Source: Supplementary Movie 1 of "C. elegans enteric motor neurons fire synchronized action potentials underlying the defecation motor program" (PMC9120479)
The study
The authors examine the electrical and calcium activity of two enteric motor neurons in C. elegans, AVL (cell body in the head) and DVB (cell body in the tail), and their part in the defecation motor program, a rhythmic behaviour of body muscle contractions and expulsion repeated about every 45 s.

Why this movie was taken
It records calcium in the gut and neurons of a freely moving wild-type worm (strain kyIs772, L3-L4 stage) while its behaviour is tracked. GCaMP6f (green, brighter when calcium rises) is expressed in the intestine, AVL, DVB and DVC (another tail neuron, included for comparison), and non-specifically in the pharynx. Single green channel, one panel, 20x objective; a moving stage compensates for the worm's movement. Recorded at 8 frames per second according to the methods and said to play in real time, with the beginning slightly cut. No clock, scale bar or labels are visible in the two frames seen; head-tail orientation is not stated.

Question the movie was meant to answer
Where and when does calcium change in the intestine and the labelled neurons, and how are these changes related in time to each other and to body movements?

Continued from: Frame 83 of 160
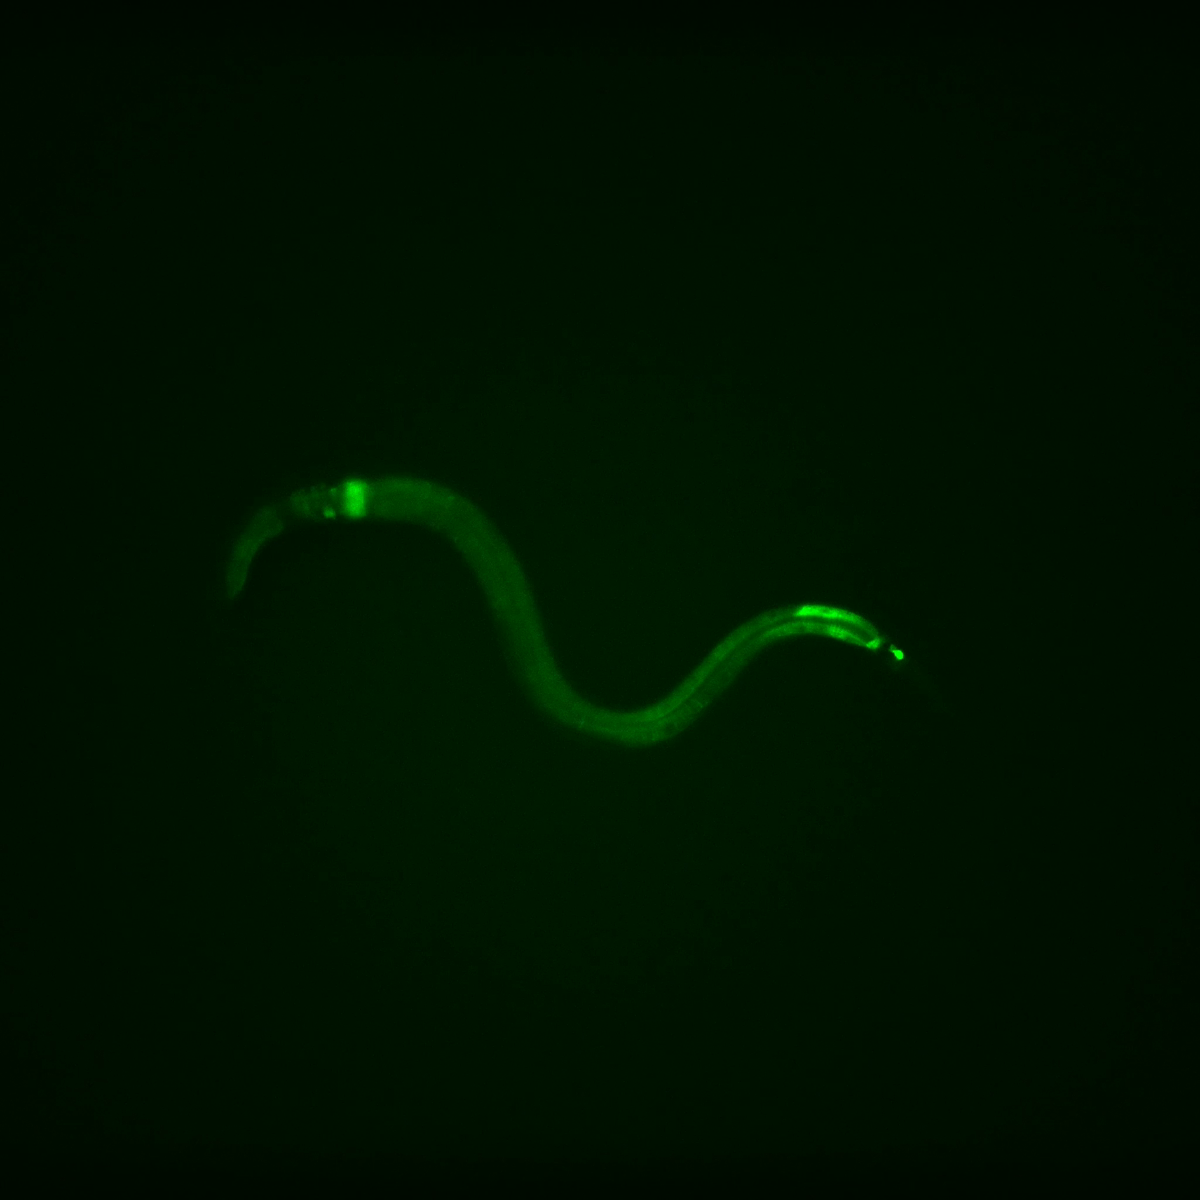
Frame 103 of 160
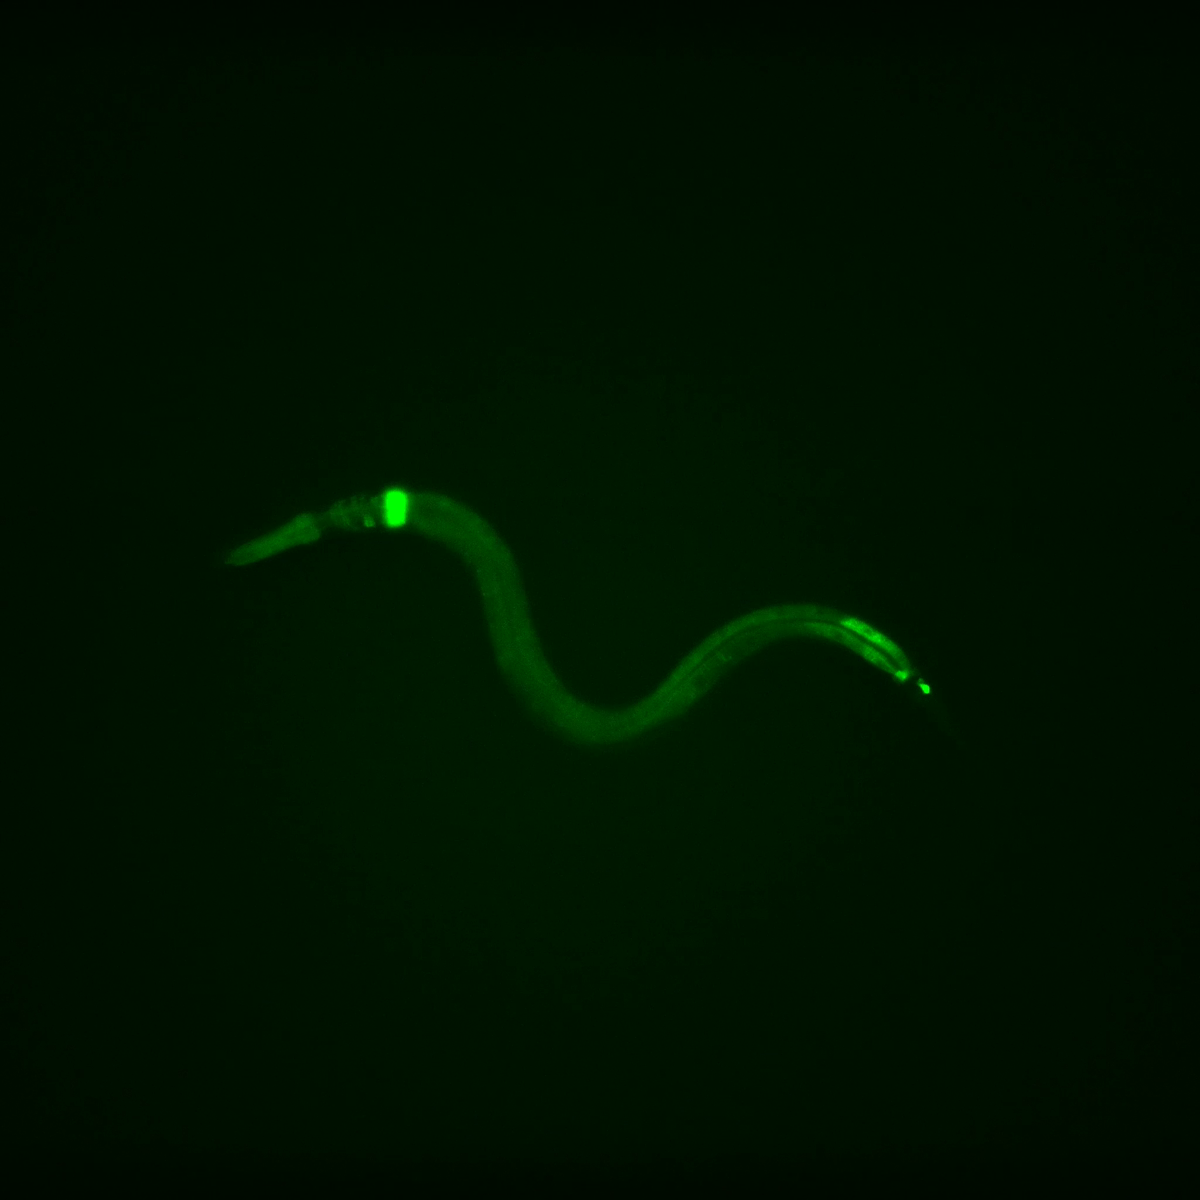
The gut and AVL are settling towards rest while the locomotor muscles launch another reversal. For roughly the first 0.5 s the bends continue tailward as forward crawling ends, then posture holds for about 0.9 s as the head straightens from its sharp bend. In the last 0.6 s or so the midbody and posterior bends run headward as the anterior body slides tailward, so the forward crawling was brief. This is crawling rather than body-wall contraction, and head-bend changes make the small changes in ring-to-tail length unusable.

The posterior gut cells lose the rest of their extra signal in the first 1.5 s and then level off near the value before the wave, so calcium clearance there is complete. AVL's soma fades slowly and stays above its level before firing. The tail spot stays compact and bright, so it may hold high baseline reporter in DVC or DVB rather than continued firing. No enteric pulse recurs.

The anterior ring regains full brightness in the next step, about 0.1 s, and holds it while the main gut stays low. Its dimming was therefore a flicker, possibly only focus or head movement, not recovery.

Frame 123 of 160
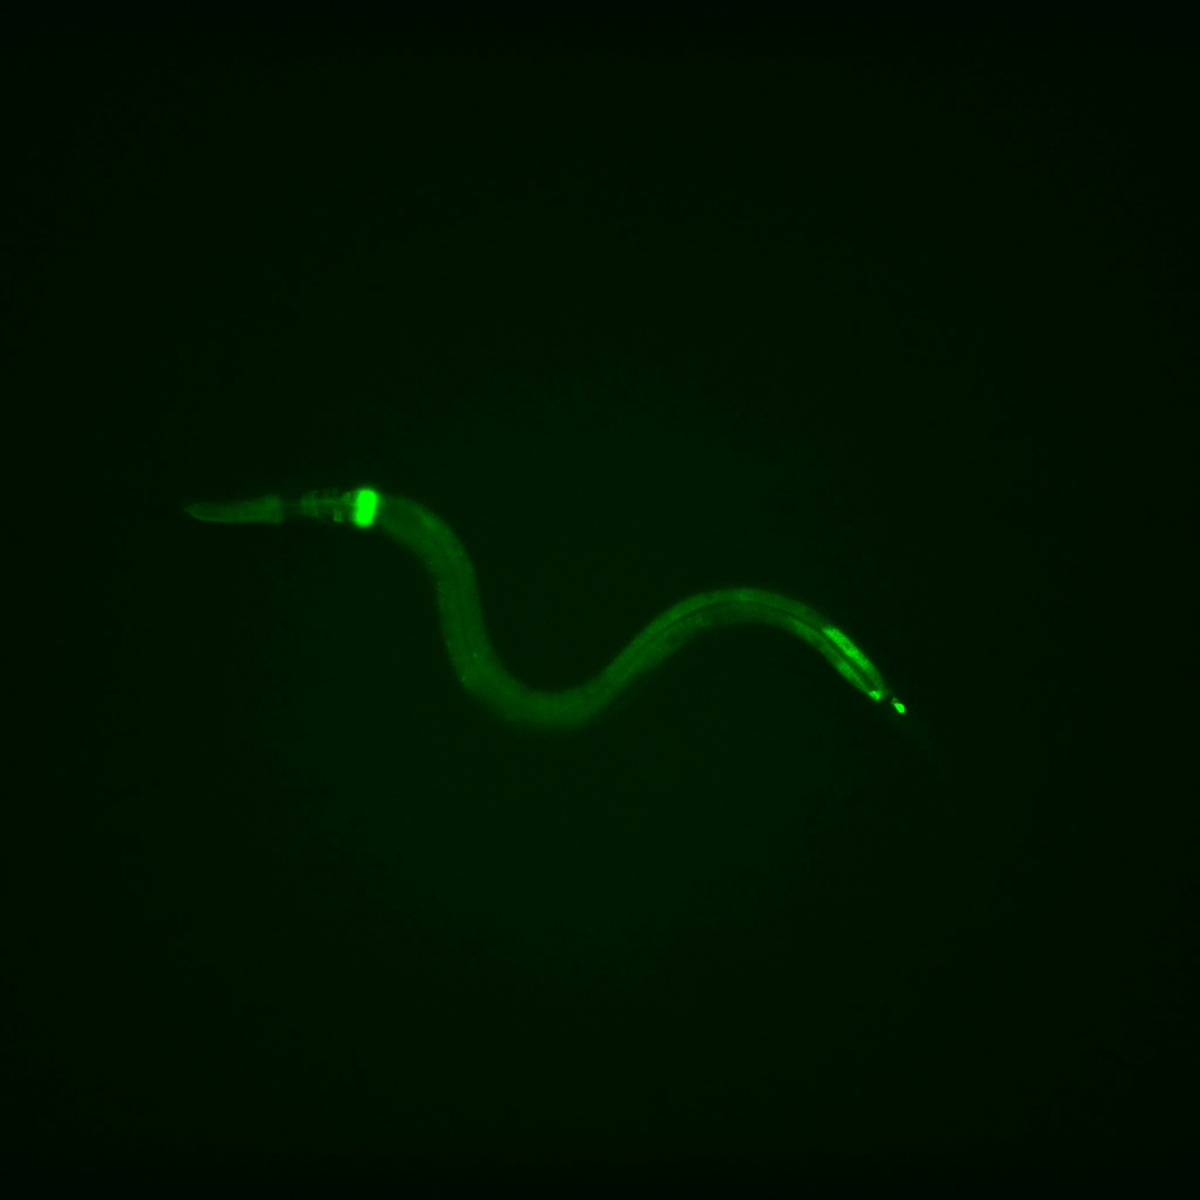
The defecation system has settled into its quiet phase between programs, about 10 s after the gut wave. GCaMP in the main intestine stays low, and the posterior cells hold a steady level, with patches beside the lumen much like those before the wave. These patches now look more like a high resting signal or reporter level than slow clearance still under way. In other work, IP3-receptor stores refill during this pause; at a roughly 45 s period, the next wave should fall after the movie ends.

Neither neuron fires again visibly: AVL's soma remains a faint point and the tail spot stays compact and bright, which supports a baseline signal there. The anterior ring also holds its brightness, still uncoupled from the main gut.

The locomotor muscles carry the reversal on and then pause. For about 0.6 s the bends keep running headward along the body while the head straightens, then posture holds nearly fixed for about 1.4 s. No body-wall contraction or enteric pulse is discernible.

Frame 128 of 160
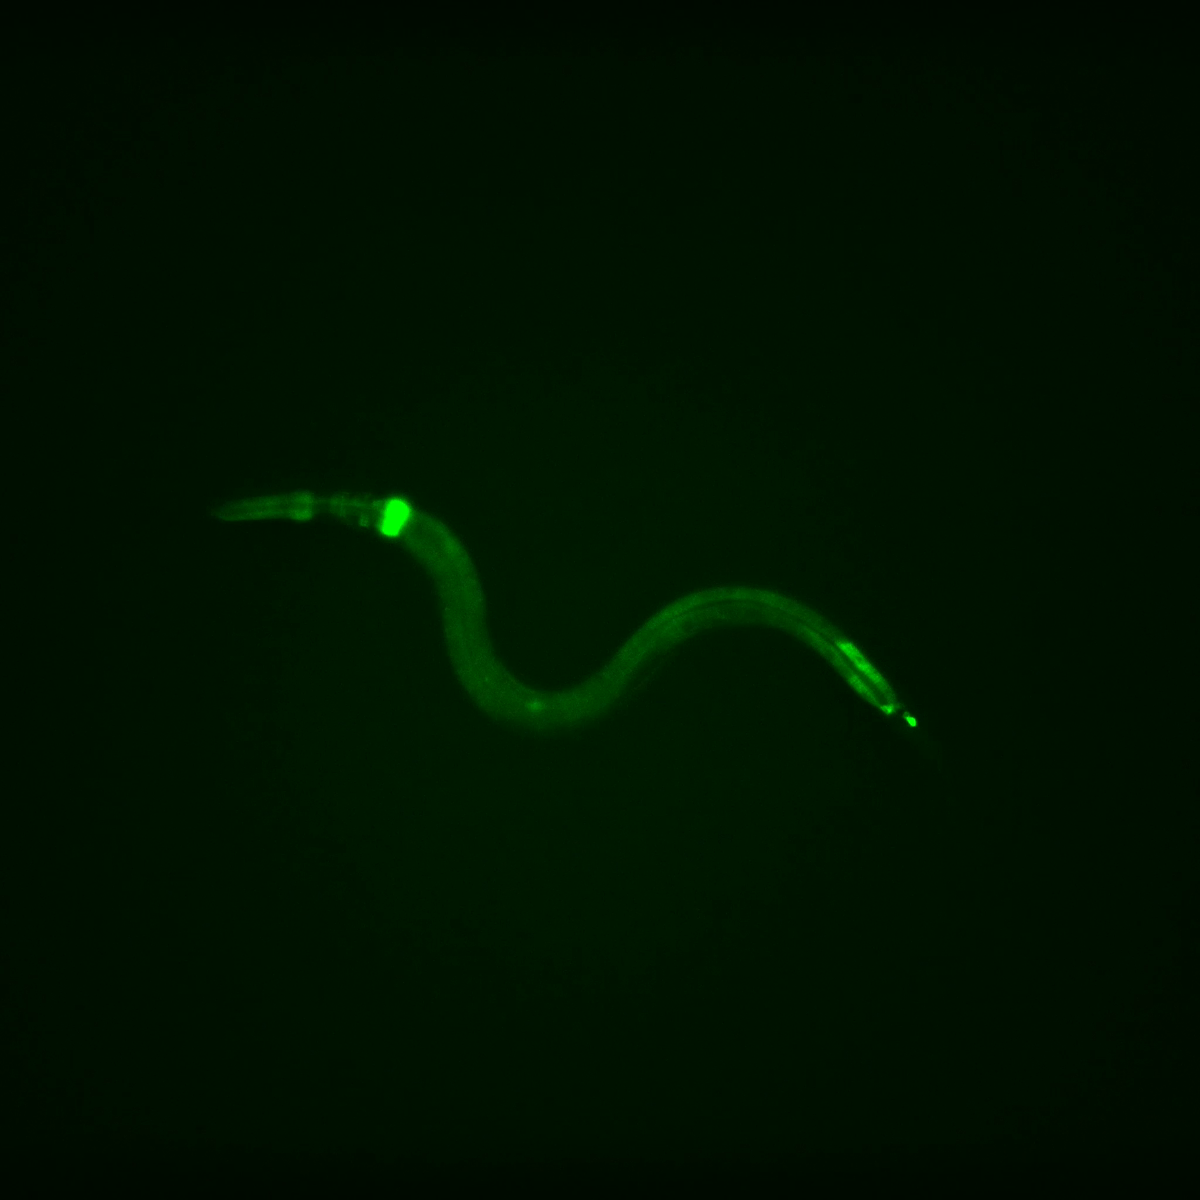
The gut stays in its quiet phase, but one midgut cell may be showing a small local calcium event. A compact bright point appears in the outer midbody bend between frames 126 and 128, within about 0.25 s, with no matching rise around it. A brief IP3-receptor release that fails to recruit its neighbours could do this, though a reporter-rich inclusion rotating into focus is equally possible on this evidence. Nothing resembles a second wave: the posterior patches stay nearly unchanged, AVL's soma shows no rise, and the tail spot stays compact and bright.

The locomotor muscles resume backward crawling after a short hold. The head and anterior ring slide tailward in the last few frames while the bends hold their place or edge headward. The ring-to-tail span shortens by about 2%, which changing curvature could explain. The corpus of the pharynx also looks sharper and slightly brighter, but head movement or focus could account for that.

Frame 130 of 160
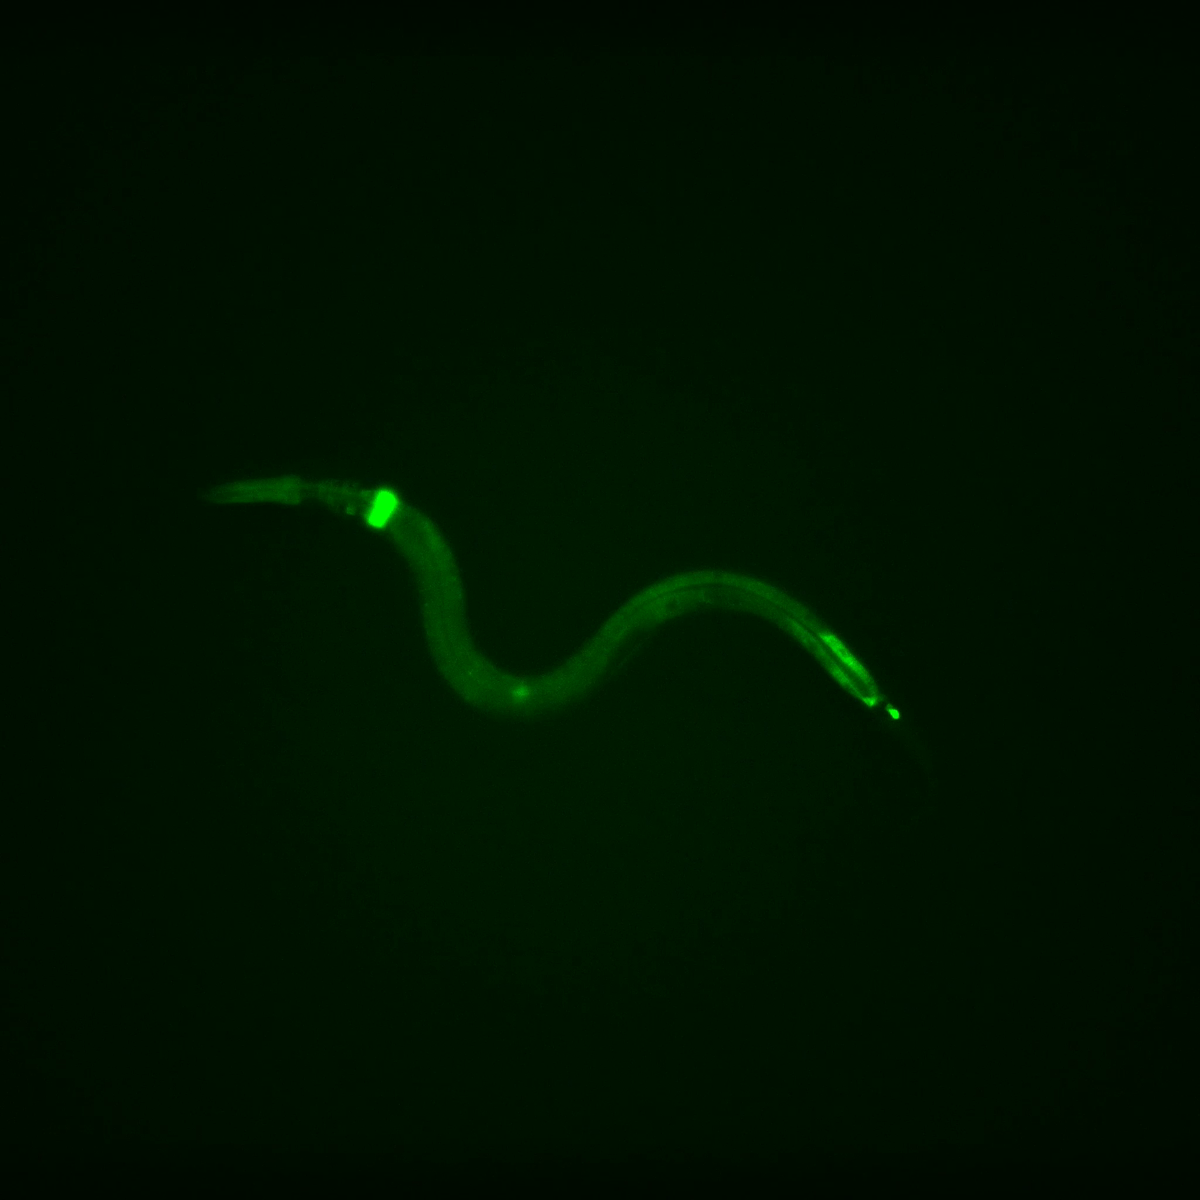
The gut remains in its quiet phase, and the possible local event in the midgut persists without recruiting neighbouring cells. The point in the midbody bend travels with the tissue and becomes slightly brighter and more distinct over about 0.25 s, while the surrounding gut stays low. A confined IP3-receptor release remains possible, but persistence with no spread fits a reporter-rich inclusion coming into focus at least as well.

The locomotor muscles continue the reversal: the whole body shifts in the field, partly perhaps through stage motion, but the bends move farther headward than the ring or tail spot. The ring-to-tail span hardly changes, so the small shortening in my last note did not develop into a contraction.

The pharyngeal corpus blurs and dims again within one frame step, so its earlier sharpening was probably focus or head movement. AVL's putative soma stays faint and the tail spot compact, with no new neuronal response.

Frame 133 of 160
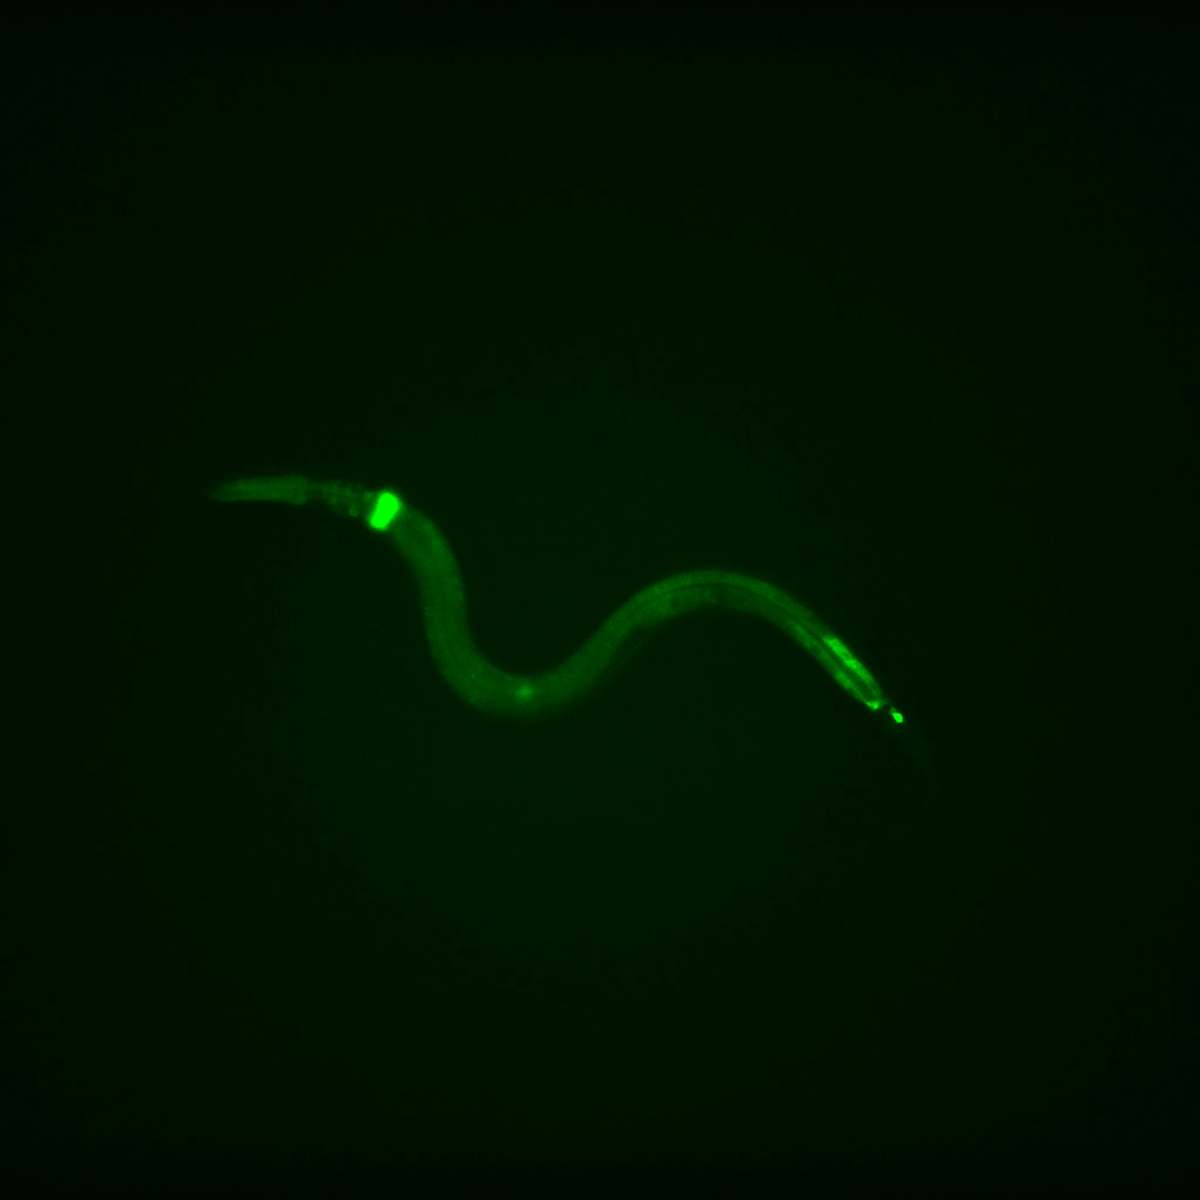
The gut stays in its quiet phase, and the bright point in the midgut still recruits nothing around it. It is now about 0.5 s old; it peaked about 0.2 s before this frame and is slightly weaker, and it stays at the same place in the tissue as that slides tailward through the midbody bend. A rise to a peak followed by a slow fall, with nothing spreading, would suit a local IP3-receptor release confined to part of one cell. A reporter-rich inclusion drifting through focus could look the same, so neither is excluded.

The locomotor muscles probably continue the reversal slowly. The head, midgut point and tail spot all slide a little tailward along the body's path while the bends hardly move in the field. The ring-to-tail span barely changes, so body-wall contraction is not evident.

The posterior gut patches look marginally dimmer and more broken, too small a change to call further calcium clearance. AVL's soma stays faint and the tail spot compact, with no new neuronal firing.

